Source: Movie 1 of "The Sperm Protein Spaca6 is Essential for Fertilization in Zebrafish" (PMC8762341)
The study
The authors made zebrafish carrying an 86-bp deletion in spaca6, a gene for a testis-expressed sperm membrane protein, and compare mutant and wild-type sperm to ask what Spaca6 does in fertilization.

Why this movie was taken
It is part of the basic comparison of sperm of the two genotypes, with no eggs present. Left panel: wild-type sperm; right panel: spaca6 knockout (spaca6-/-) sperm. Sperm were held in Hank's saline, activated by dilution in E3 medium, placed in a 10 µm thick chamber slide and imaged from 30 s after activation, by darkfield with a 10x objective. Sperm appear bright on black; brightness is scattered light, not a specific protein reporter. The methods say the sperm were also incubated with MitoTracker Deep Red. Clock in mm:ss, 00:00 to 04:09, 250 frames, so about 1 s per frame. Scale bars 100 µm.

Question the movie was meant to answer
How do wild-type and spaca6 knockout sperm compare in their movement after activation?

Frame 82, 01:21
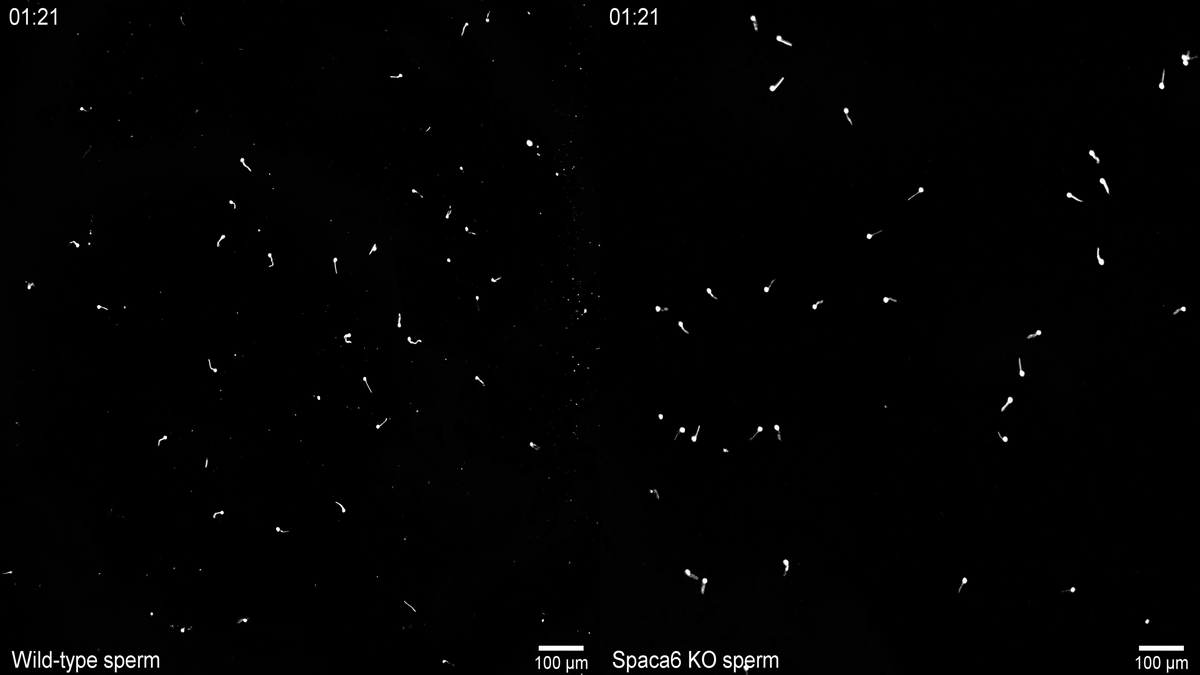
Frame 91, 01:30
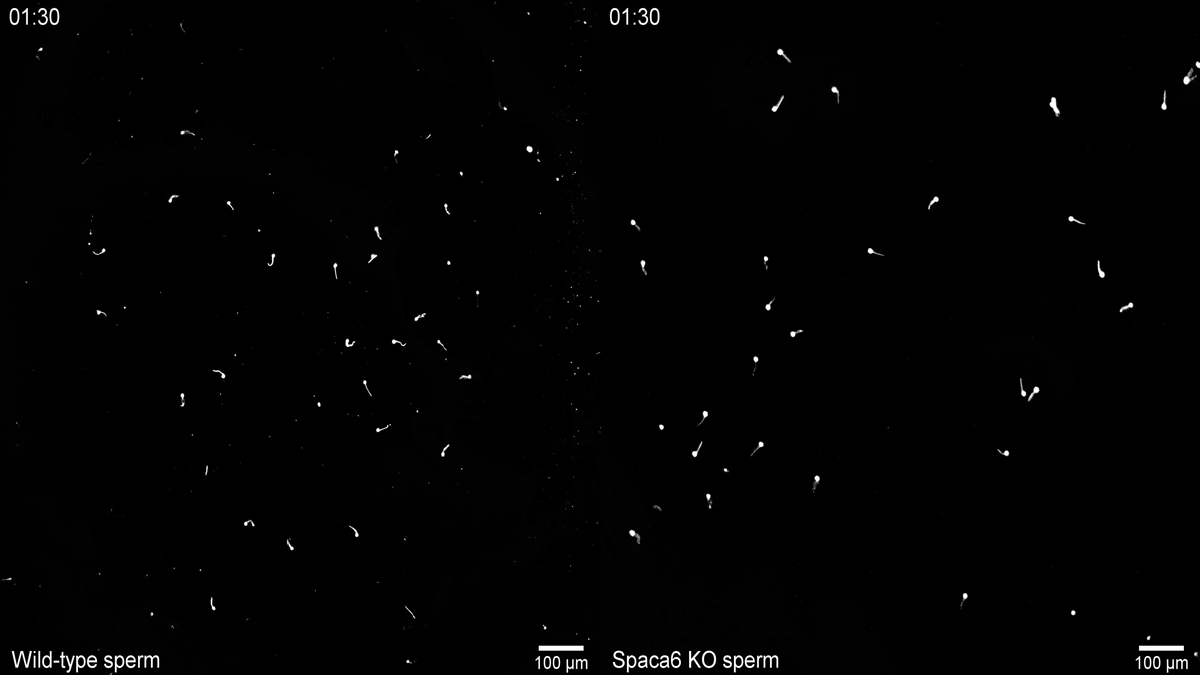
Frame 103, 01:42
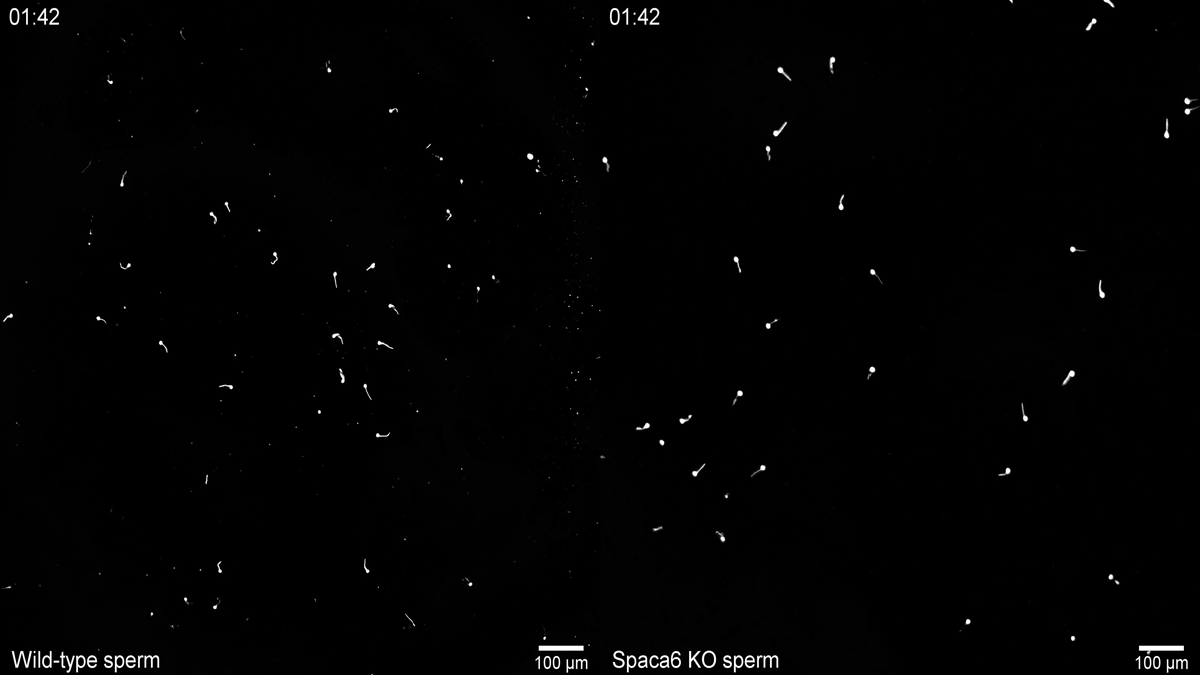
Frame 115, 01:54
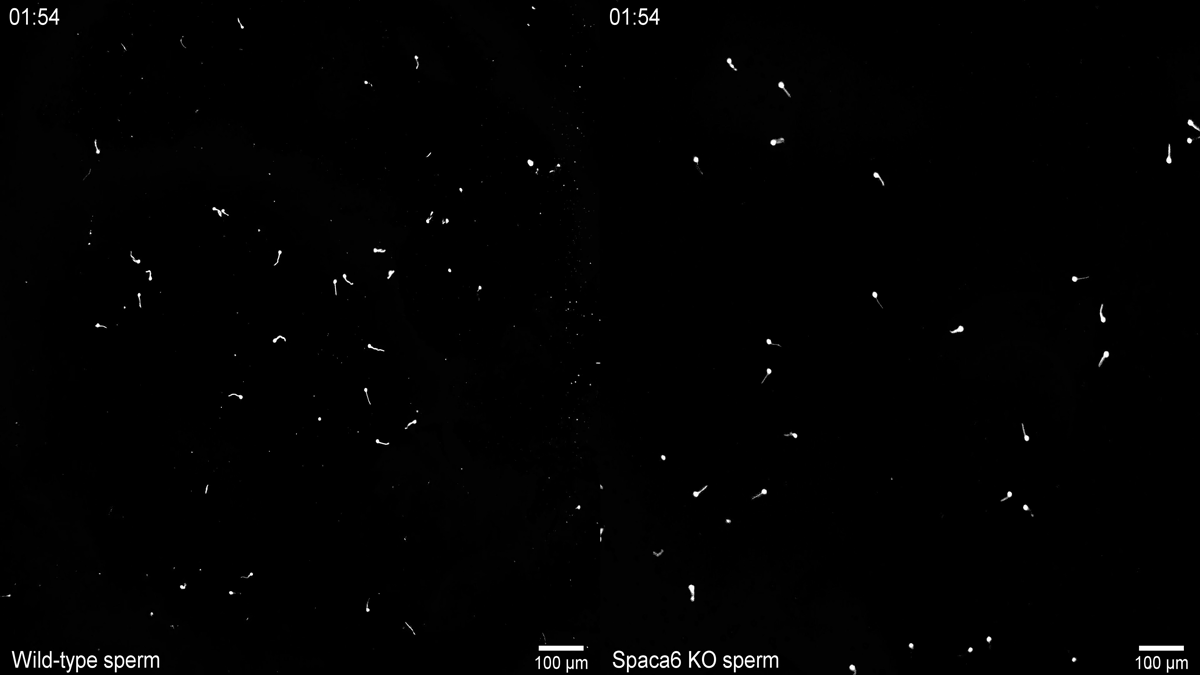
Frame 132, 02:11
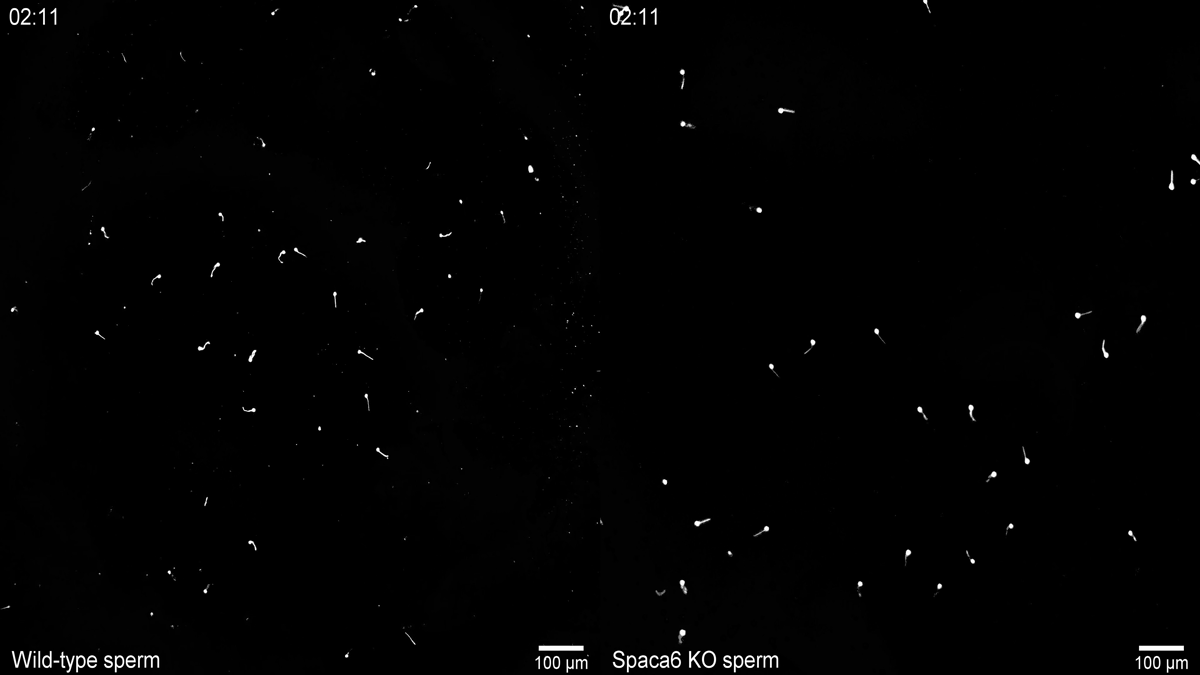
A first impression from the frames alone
Zebrafish sperm can wait idle for minutes after activation, then start, and one stops and restarts. Seen: several sperm move only with the fluid, tail straight, for tens of seconds to more than two minutes after dilution, then bend the tail and swim. One mutant swims, rests about 15 s and swims again. Established: fish sperm motility is usually treated as one synchronous, osmotically triggered burst that runs down with ATP. Inference: the axoneme may have a reversible off state that keeps usable ATP, so a population could stagger its active window. Most cases are in the mutant, but one wild-type cell does it, and flow, density and visibility differ between fields.

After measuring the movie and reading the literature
Idle zebrafish sperm start swimming at staggered times
In one normal and one mutant zebrafish sample, a minority of sperm drift passively while others swim and then abruptly begin to swim, and one cell of each type swims, goes still and swims again.

The cause could not be tested: there is no fast flagellar imaging, coated chamber, controlled mixing or calcium and ATP readout, and there is one field per genotype. What follows separates what is seen from what is inferred.

Fish sperm are usually described as switching on together when diluted into hypoosmotic water. Here, cell by cell, the switch is less tidy. In the mutant field, 8 of 45 passive stretches end with the cell swimming away within one or two frames, at about frames 23, 33, 53, 77, 90, 109, 162 and 180. The four drifter starts named by the first reader are real. So is the swimmer that rests: it swims to frame 163, drifts 16 frames and resumes. In wild type I find five starts, not one, and one cell that swims in, goes still at frame 74 and leaves at frame 154. So it is not a consequence of losing Spaca6. Rates cannot be compared.

Several details weaken the simple version. Most mutant passive stretches, 37 of 45, show no start. The longest wait, 161 frames, is joined across a crossing and its tail is faint and sometimes hooked. Two other starters have curved tails. The best straight-tail waits are 74 frames in mutant and 98 in wild type. Reversal rests on two cells: the mutant one has a faint tail while resting, and the wild-type one has specks by its tail and restarts as a swimmer arrives.

Mutant idle cells drift side by side at different speeds, which fits free cells at different depths rather than glued cells on a moving stage. Swimmers pass near some idle starters long before they start, so poor local mixing does not explain those; three mutant starters had no such witness, so for them it might. Six of eight mutant starts lack a preceding close pass, so bumping is not the general trigger.

The best reading is a spread of onset times with an occasionally reversible still state. An axonemal off state or preserved ATP is untested.

'Minutes' is unsafe. Swimmers move 29 down to 12 µm per frame by the scale bar, while the paper plots under 2 µm/s on average and gives no frame interval. Jitter could not settle it.

The paper reports mean speed and displacement only. The other two movies cannot test it. The nearest opened paper, PMC4749565, starts zebrafish sperm osmotically and reports spinning after calcium release, not waiting or restarting in the passages read. Flagellar pausing is known in other sperm (memory, untested), so this is a modest new case.

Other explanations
1. Late or uneven activation after manual 1:4 dilution (about 20% as main cause). For: low dilution, hand mixing; 3 of 8 KO starters had no nearby swimmer to show the fluid was permissive. Against: others did; does not explain swim-stop-restart.
2. Transient adhesion or restraint by wall or debris (about 15%). For: 10 µm chamber; specks near the WT stop-restart cell's tail; hooked tail of the f162 KO cell could be a weak or hindered beat. Against: KO drifters move freely at varied speeds.
3. Mechanical wake-up by a passing swimmer (about 10%). For: KO f109 (pass at f103-106), WT f154 (arrival f153-154), possibly WT f39; KO f162 had one at 41 px. Against: 6 of 8 KO starts (f23, f33, f53, f77, f90, f180) show no swimmer near in the preceding frames. The 8-9 px distances that a check gives for the f90, f109 and f162 cells probably include the cell's own tail peak, so its frame counts for those three, and its non-starter comparison, are not used.
4. Tracking swap: ruled out by eye for the listed cases, with the f43 crossing the weakest; true for WT tracks 28, 62, 208 and segments 0, 14.
5. Loss of Spaca6 (<5%): WT does it.

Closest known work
Nearest opened: PMC4749565 (passages), zebrafish sperm held quiescent, started by hypoosmotic dilution and motile for a few minutes, spinning after calcium release. Same: species, darkfield, osmotic start. Left as new: single cells that wait among swimmers, and two that stop and restart; not in the passages read.
PMC10386169 (opened, passages): micromixer made because hand activation of zebrafish sperm is poorly reproducible; supports rival 1; no single-cell idle-then-swim tracks in the passages read.
PMC8430650 (opened, passages): trout sperm change from tumbling to straight runs and turns with flagellar calcium; moving cells, not stillness and restart.
PMC5955499, PMC9603624 (openings only): ionic and osmotic control of fish sperm motility.
From memory, untested: intermittent swimming with quiescence in sea urchin sperm.

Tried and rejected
WT identity swaps (tracks 28, 62, 208; segments 0, 14). Stage drift with glued cells: speeds differ. Splices: none. Mutant-specific effect: WT does it. Contact as general trigger: 6 of 8 KO starts without one. Automatic neighbour counts for three starters and the non-starter comparison: dropped, probably contaminated by the cells' own tails. Frame interval from Brownian jitter: estimator recovers about two-thirds of simulated D with wide scatter; inconclusive. Genotype rate comparison: not attempted, WT denominator unclean and one field each. Nine of ten searches used; they cover titles and abstracts only.

